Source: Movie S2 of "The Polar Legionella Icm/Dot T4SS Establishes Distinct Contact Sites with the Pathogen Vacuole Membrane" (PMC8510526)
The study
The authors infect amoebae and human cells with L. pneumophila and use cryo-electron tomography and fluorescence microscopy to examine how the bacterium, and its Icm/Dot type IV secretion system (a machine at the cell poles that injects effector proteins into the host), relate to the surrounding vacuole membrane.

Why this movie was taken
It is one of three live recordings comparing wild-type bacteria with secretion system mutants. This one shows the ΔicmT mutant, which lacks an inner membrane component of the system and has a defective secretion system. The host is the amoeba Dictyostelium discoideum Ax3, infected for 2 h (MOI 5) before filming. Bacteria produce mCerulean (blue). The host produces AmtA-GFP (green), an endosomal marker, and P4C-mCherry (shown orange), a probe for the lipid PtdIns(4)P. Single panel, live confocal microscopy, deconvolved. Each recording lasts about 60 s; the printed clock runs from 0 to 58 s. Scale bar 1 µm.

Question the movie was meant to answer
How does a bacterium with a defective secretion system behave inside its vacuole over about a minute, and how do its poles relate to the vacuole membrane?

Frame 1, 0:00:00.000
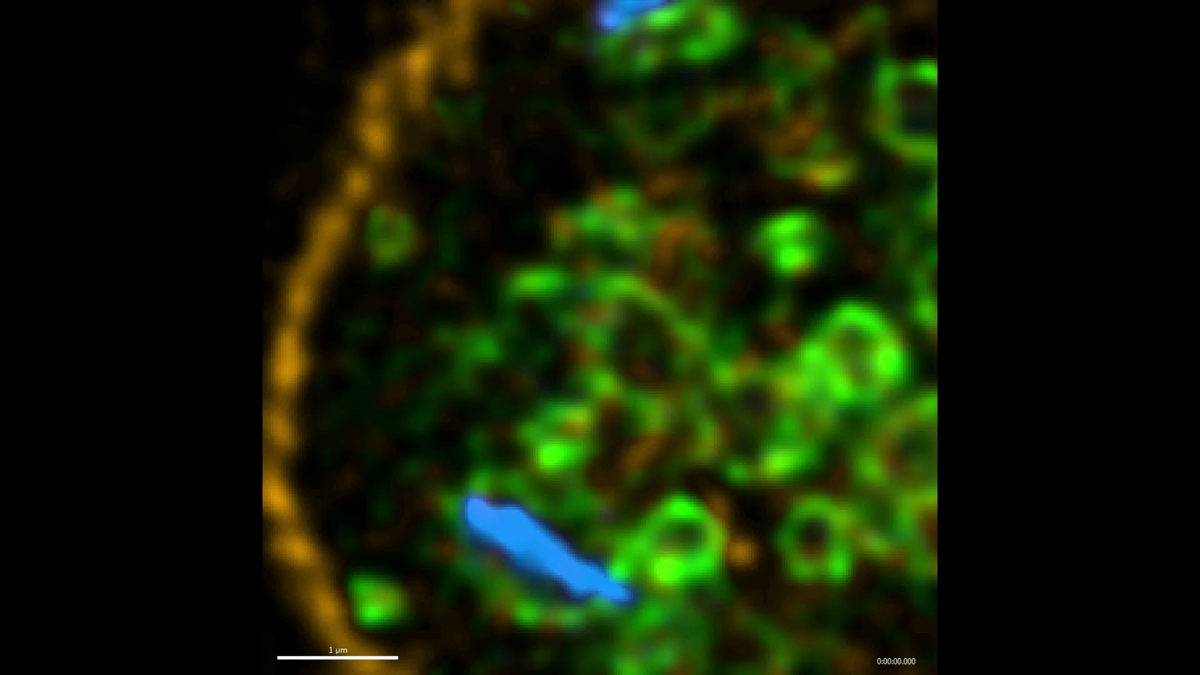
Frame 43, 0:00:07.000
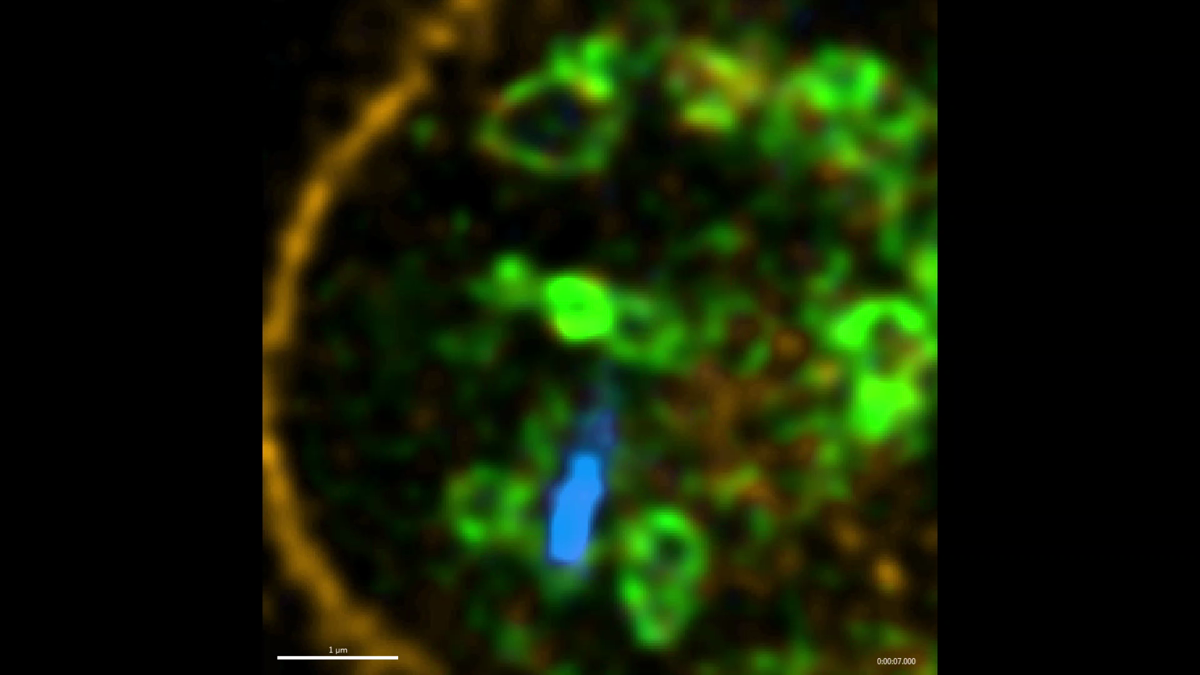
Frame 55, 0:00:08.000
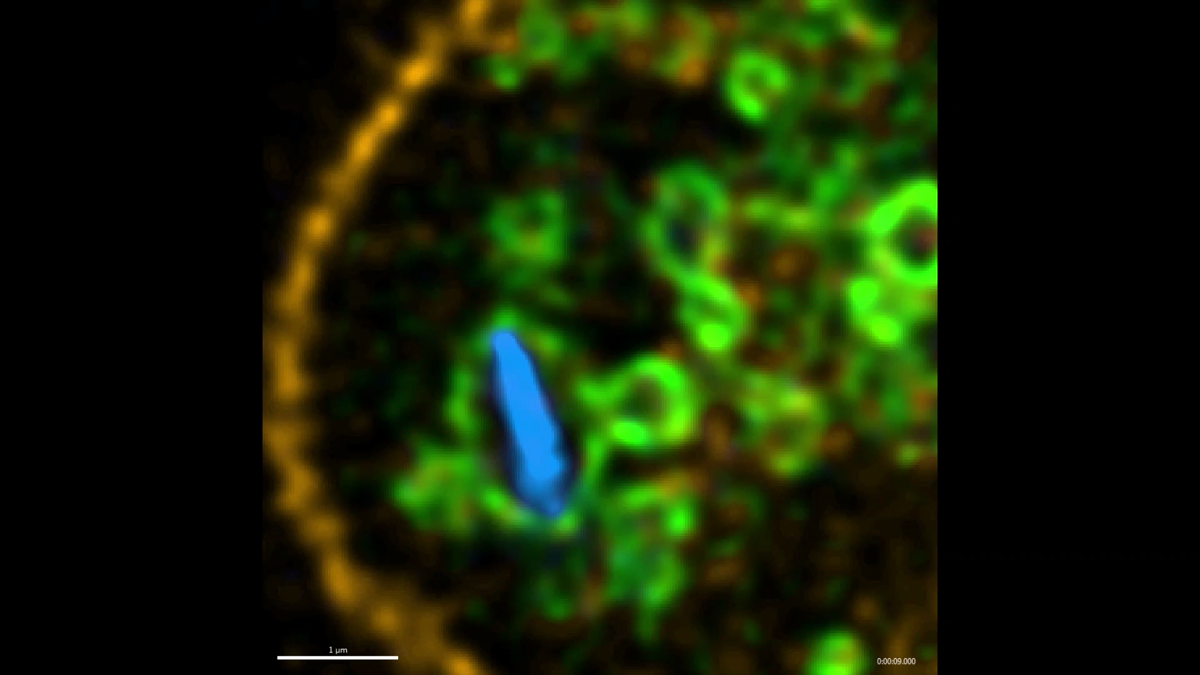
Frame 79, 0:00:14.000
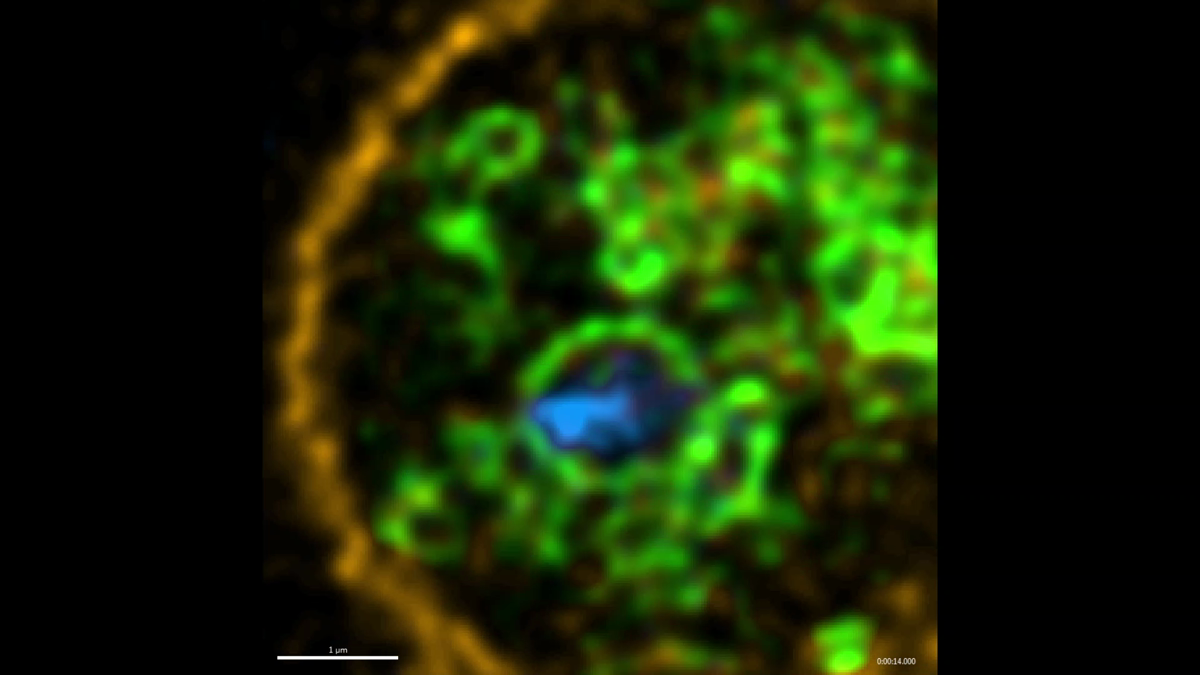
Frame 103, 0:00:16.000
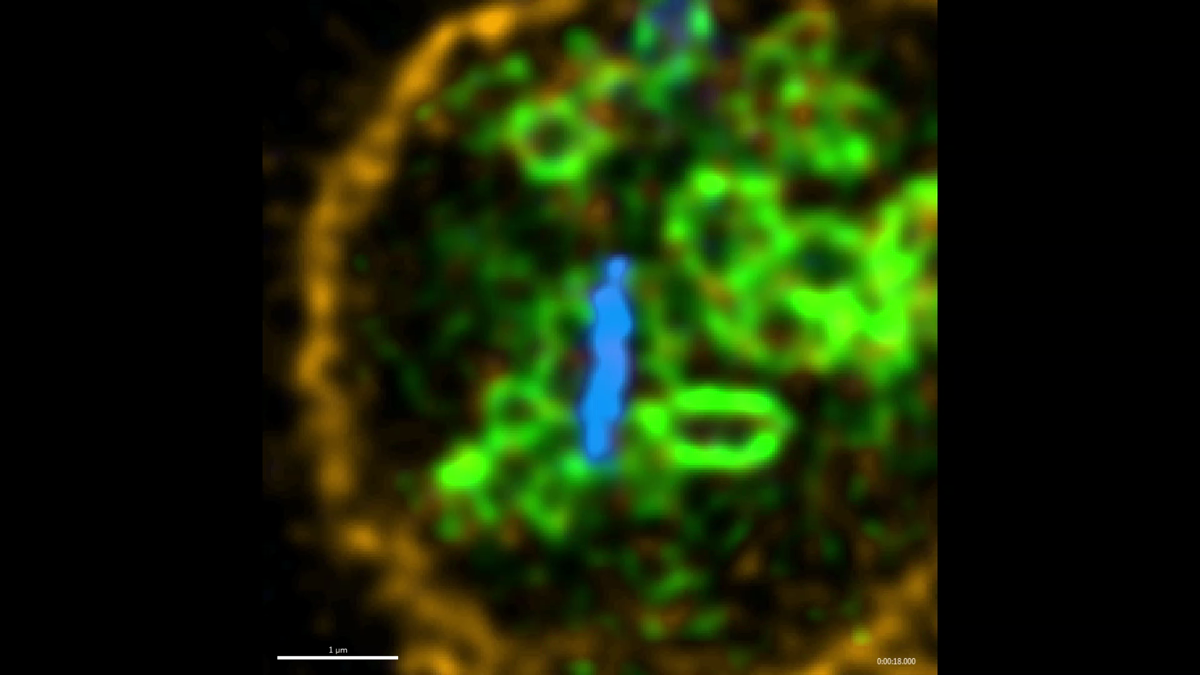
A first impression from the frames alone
The mutant rod makes a long one-way turn of nearly 300° before first reversing. Seen: the long axis goes from oblique through perpendicular and back to its starting line, then on to perpendicular again. Every readable step is in the same sense. Established: thermal rotation in a confined lumen has no preferred sense, and a defective Icm/Dot system should not supply torque. Inference: something applies sustained torque for about 18 s. Candidates are host flow shearing or rolling the whole vacuole, cytoskeletal motors pulling its wall off centre, or a flagellum or another bacterial machine pushing in a roomy lumen. The background does not predict a directed turn. The two poles look alike and the rod tips at 2-3 s and 14 s, so a hidden flip could fake continuity.

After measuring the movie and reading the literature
Mutant Legionella turns mostly one way for 18 s
In one of three filmed vacuoles, a Legionella rod with a broken secretion system turned about 294 degrees almost entirely counter-clockwise in 18.5 seconds, if no flip was hidden between images, and what drove it is untested.

What could not be tested comes first. One ΔicmT bacterium was filmed in one plane about once a second, without a marked pole or wall. Cause therefore cannot be decided, and nothing can be said about ΔicmT mutants in general.

What is seen: over the first 18.5 s the rod's long axis advances 294 degrees counter-clockwise, 16 of 17 steps positive; the exception is -7 degrees beside a tipped view. Thresholds do not change the total. It then turns back by 19 and 8 degrees. The first reader's description is close, but 'every readable step' is too strong and the continuity is not secure: the poles look alike and the rod is tipped at frames 15, 21 and 81. Without those steps 183 degrees remain, 12 of 12 steps in one sense.

Is it more than chance? Against random step signs, corrected for window length, p is below 0.001 with all steps but 0.049 without the tipped ones. The event was also noticed before it was tested. The later part of the same track shows no unusual drift (p = 0.88), nor do the wild-type (p = 0.48) and ΔicmK (p = 0.99) movies. So it is 1 of 3 movies, and the other secretion mutant lacks it. By a textbook estimate, heat alone could move a free rod of this size more than this per interval, so only the one-sidedness calls for explanation.

What might drive it? The vacuole travels 1.6 um and neighbouring structures turn with the rod by about a quarter, which fits host traction or shear. Other measurements go against a simple rolling of the whole neighbourhood: farther structures do not follow, and an adjacent ring vesicle keeps its bearing (34.6 to 31.6 degrees) while the rod turns 43. An early sign that the wall turns with the rod was blue bleed-through and vanished on masking. The masked method recovers imposed turns, yet real frame pairs match too poorly for the negative to count. Motility of the rod itself remains possible; the inoculum was early-stationary.

The paper scores contact time and mentions possible intravacuolar motility. Its Fig. 3A stills show reorientation, too sparsely to show the turn. Active phagosome rotation is already measured in macrophages (PMC9512794). What is left as new is one live-bacterium example. I judge it a real axis turn and a new case of a known kind: host-driven about 40%, chance about 30%, torque from the rod about 18%, hidden flips about 12%.

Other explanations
1. Chance run of random reorientation, noticed after the fact (~30%). For: one event; no drift later; 0 of 2 other movies; p = 0.049 once tipped steps are removed. A textbook estimate for a free rod this size in water is ~73 deg rms per image interval, so heat could supply motion of this size to a hindered rod. Against: 12 of 12 safe steps share one sign; p < 0.001 with all steps.
2. Torque on the rod relative to its surroundings, such as a flagellum (~18%). For: early-stationary inoculum and the authors' phrase 'intravacuolar bacterial motility'; the ring vesicle that does not orbit. Against: no flagellum imaged; 16 deg/s is slow for a swimming cell (established knowledge); poles often touch the wall.
3. Hidden flips or 3D tumbling faking continuity (~12%). For: tipped views, single plane, like poles. Against: 16 of 17 steps are below 40 deg, and f27-f75 covers ~113 deg without a strongly tipped view.
4. Repeated frames, thresholds or scene rotation: excluded as main cause.

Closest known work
Nearest opened: PMC9512794 (passages). Single phagosomes in macrophages rotate actively; average 6.9 deg per 2 s; the active-rotation threshold was set so that none was detected in nocodazole-treated cells; motor tug-of-war suggested. Same: phagosomal cargo turning over seconds during transport. Differs: inert, tightly wrapped particles in macrophages. Left as new: only one example of a live bacterial rod in an amoeba vacuole, faster (~16 deg/s) and mostly one-way.
PMC5638882 (passages): endocytosed gold nanorods show active rotational diffusion and slow directed orientation changes; much smaller cargo.
PMC3777869 (passages): Legionella vacuoles in Dictyostelium at 2 h move along microtubules (~40 nm/s), slowed without LegG1; images every 15 s; no rotation found in the passages read.
PMC9767927 (abstract only): kinesin teams turn nanorods unidirectionally in vitro. PMC5719076 (abstract only): phagosome transport depends on size.
No report of a measured one-way turn of Legionella in its vacuole was found in openly searchable abstracts.

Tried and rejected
A first polar cross-correlation suggested the wall turns with the rod (274 of 294 deg, r = 0.93). This was an artefact of blue bleed: after unmixing and masking the rod, r = -0.11. Pole brightness failed to mark one pole: asymmetry is near zero in most in-plane frames. In the wild-type movie small spots seem to sit near the rod poles as it reorients (by eye); not quantified and compatible with contact sites. The drift test was repeated on both other movies and on the later part of the main movie: negative in all.

